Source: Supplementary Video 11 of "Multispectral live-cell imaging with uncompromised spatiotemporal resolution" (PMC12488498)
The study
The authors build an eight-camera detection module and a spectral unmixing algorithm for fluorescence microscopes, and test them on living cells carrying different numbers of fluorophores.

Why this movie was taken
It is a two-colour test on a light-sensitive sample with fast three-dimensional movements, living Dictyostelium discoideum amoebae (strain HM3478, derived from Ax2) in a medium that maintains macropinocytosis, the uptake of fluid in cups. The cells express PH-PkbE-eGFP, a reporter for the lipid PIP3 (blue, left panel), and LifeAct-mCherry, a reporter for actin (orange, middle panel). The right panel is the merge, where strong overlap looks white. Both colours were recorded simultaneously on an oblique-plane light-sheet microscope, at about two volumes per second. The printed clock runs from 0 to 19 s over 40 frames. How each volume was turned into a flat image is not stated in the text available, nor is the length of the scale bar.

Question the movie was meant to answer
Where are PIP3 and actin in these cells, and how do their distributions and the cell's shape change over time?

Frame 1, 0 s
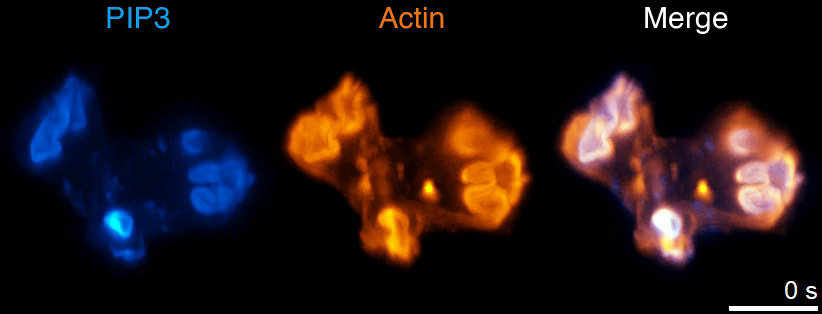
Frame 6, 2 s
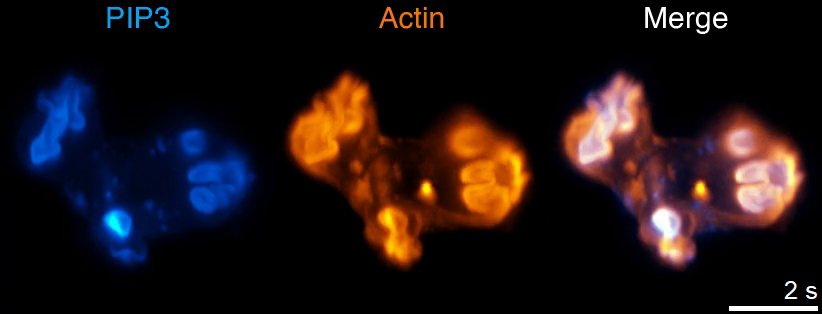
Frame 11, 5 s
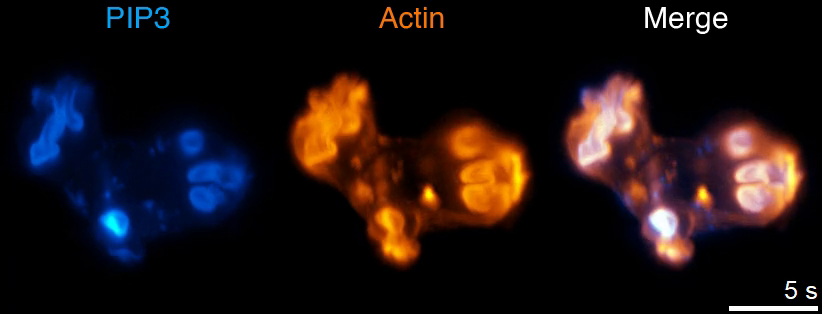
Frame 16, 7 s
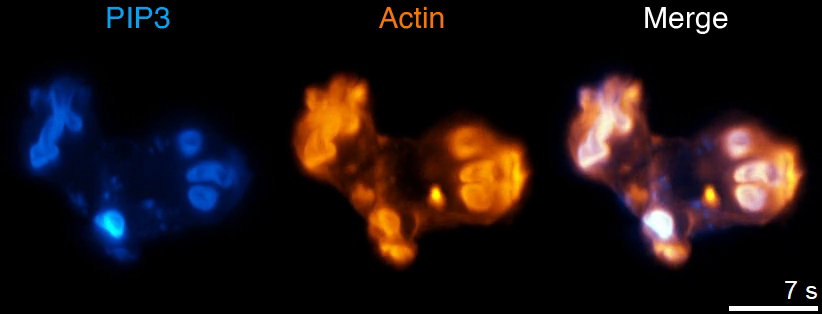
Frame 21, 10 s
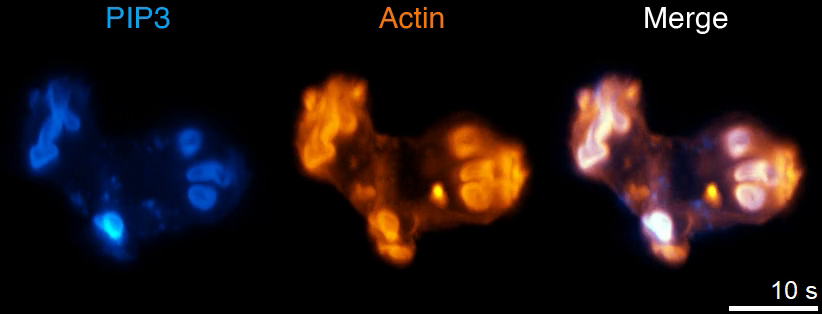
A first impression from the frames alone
A long-lived, PIP3-independent actin focus moves back and forth with a dim side of fixed orientation. The focus persists for the whole movie, reverses direction, and looks larger when farther from the nearby margin and smaller when close to it. Its dimmer side always faces that margin. This repeatable link between position and size suggests motion along a tilted path, as if it were hinged or tethered near the margin. Candidates are an actin coat on an old endosome or post-lysosome (WASH-driven coats are known in Dictyostelium), a ventral focus, or a protruding spike seen nearly end-on. The last would explain the fixed dim side as its shaft. All identities are inference.

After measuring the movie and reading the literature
A wandering red spot, not a hinged spike
In one Dictyostelium cell, one bright spot in the actin channel, without PIP3 signal, wanders for all 19 s and gets slightly brighter higher in the image, but its faint side does not swing as it would if the spot were hinged near the cell edge; what the spot is remains untested.

What cannot be tested comes first: there is one such focus, in one cell, in the only Dictyostelium movie, with no depth data, no membrane or lysosome marker and no raw spectra. Identity and mechanism are inference throughout.

The spot itself is real. It is there in 40 of 40 frames, is the brightest actin object in 3 of 3 frames checked, and shows no PIP3 excess (-0.02 +/- 0.066 of background; actin control 9.7x). It wanders rightward with reversals, 104.5 px of path for 20.6 px net, while cups and lobe barely move between frames.

The first reader thought it grew when far from the margin. The bright contour does follow distance (rho 0.51 raw, 0.70 detrended), most clearly late in the movie, but other measures are weak or null. What changes is mainly brightness; width shows no clear change, and a planted 3% width change would have been seen, though a smaller one might not. Distance from the margin is almost the same variable as height in the image (rho -0.96), and with height held constant the relation reverses. So the margin has no demonstrated role.

The faint side points roughly image-down in 40 of 40 frames at low contours, but the core is almost symmetric, longer downward in only 60% of frames. Vertical blur affects small puncta in both channels, without consistent one-sidedness, so optics may be part of the answer.

The hinge reading predicts that the faint side swings as the spot moves sideways. My first test gave a small slope of the hinge sign (0.26 +/- 0.10 deg/px), but it could not recover planted hinges, so I withdraw it. A two-component fit recovers planted pivots at 25, 45 and 80 px (2.58, 1.60, 0.96) and pure translation (0.04). On the movie it gives -0.44 +/- 0.18, the opposite sign. Its residual is larger on real data than on synthetics, and distant or moving pivots were not tried. A fixed nearby hinge is therefore disfavoured; a translating spike is not.

The most plausible identity is an organelle-scale body: an actin-coated post-lysosome, since LifeAct and Arp2/3 are reported there, or a compartment retaining mCherry. Cup-initiating F-actin foci acquire PIP3; this one did not within 19 s.

The source text discusses cup closure only. Figs 3-6 show other cells; Supplementary Fig. 25, the one for this experiment, was not available. Observation partly confirmed, tethering unsupported, interest low.

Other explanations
1) Actin-coated late endosome/post-lysosome, about 35%: as above.
2) Retained mCherry in a digestive compartment, or ingested/autofluorescent material, about 25%. For: mCherry resists acid quenching and can be cleaved in lysosomes (mammalian cells). Against: no direct evidence here; absence of GFP says little, because GFP is on a different reporter.
3) Ventral or cortical actin focus, about 15%. For: compact, PIP3-free. Against: moves about a fifth of a scale bar while neighbouring regions hardly move. Depth untested.
4) Translating tilted spike, not hinged nearby, about 12%. For: one-sided skirt 40 of 40 frames, brightness rise without clear width change. Against: no membrane outline available.
5) Spike hinged near the lower margin, about 3%. My first hinge test (skirt centroid, 0.26 +/- 0.10 deg/px, sign for a hinge, rho 0.44 with prediction) proved unable to recover planted hinges (0.41 +/- 0.40 and 0.55 +/- 0.22 where 2.38 and 1.31 were planted) and is withdrawn. A two-component fit recovers planted hinges at 25, 45 and 80 px (2.58, 1.60, 0.96 deg/px) and planted translation (0.04). The real value is -0.44 +/- 0.18, opposite in sign (40 of 40 frames fitted). Limits: fit residual 17.5 against 6.3 in synthetics; pivots were fixed and directly below the mean position; pivots farther away, or moving, were not tested.
6) Other, including actin aggregate, about 10%.
Optics: small puncta are elongated vertically (v/h 1.27 PIP3, 1.17 actin) but not consistently one-sided (D>U 46% and 55%), so blur contributes and may not suffice; dim puncta do not test the wings of a saturated object.

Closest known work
PMC5450189 (passages opened), nearest: LifeAct and Arp2/3 on Dictyostelium lysosomal vesicles and on post-lysosomes before exocytosis. Same: LifeAct-positive intracellular bodies in this organism. Differs: vesicles identified by markers; the retrieved passages give no PIP3 reporter or brightness-position relation. What is left as new: only one unidentified example with a one-sided skirt and a small brightness-position relation.
PMC7614961 (passages opened): PIP3 domains arise at a pre-existing small F-actin focus (11/11). Same: small F-actin focus in macropinocytic Dictyostelium. Differs: ours shows no PIP3 excess over 19 s.
PMC3931630 (passages opened): mCherry persists and can be cleaved in lysosomes; mammalian cells, other fusions.
PMC6177004 (passages opened): WASH-driven actin in v-ATPase recycling from post-lysosomes.
PMC4920178 (abstract only): model Hirano bodies, a lead only.

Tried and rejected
Stage drift. Per-frame autoscaling: saturated counts vary and means decline smoothly. Background rising near the margin: opposite trend, rho -0.37. Cross-talk from or into PIP3: no excess. Skirt-centroid hinge test of a check, including its 220 px pivot estimate, withdrawn after failing its positive control. A check crashed on an indexing error and gave no result. Nearest-edge distance of a check discarded (jumps when a background pocket closes at frame 24). Searches for ventral foci and rocketing macropinosomes gave no direct match.

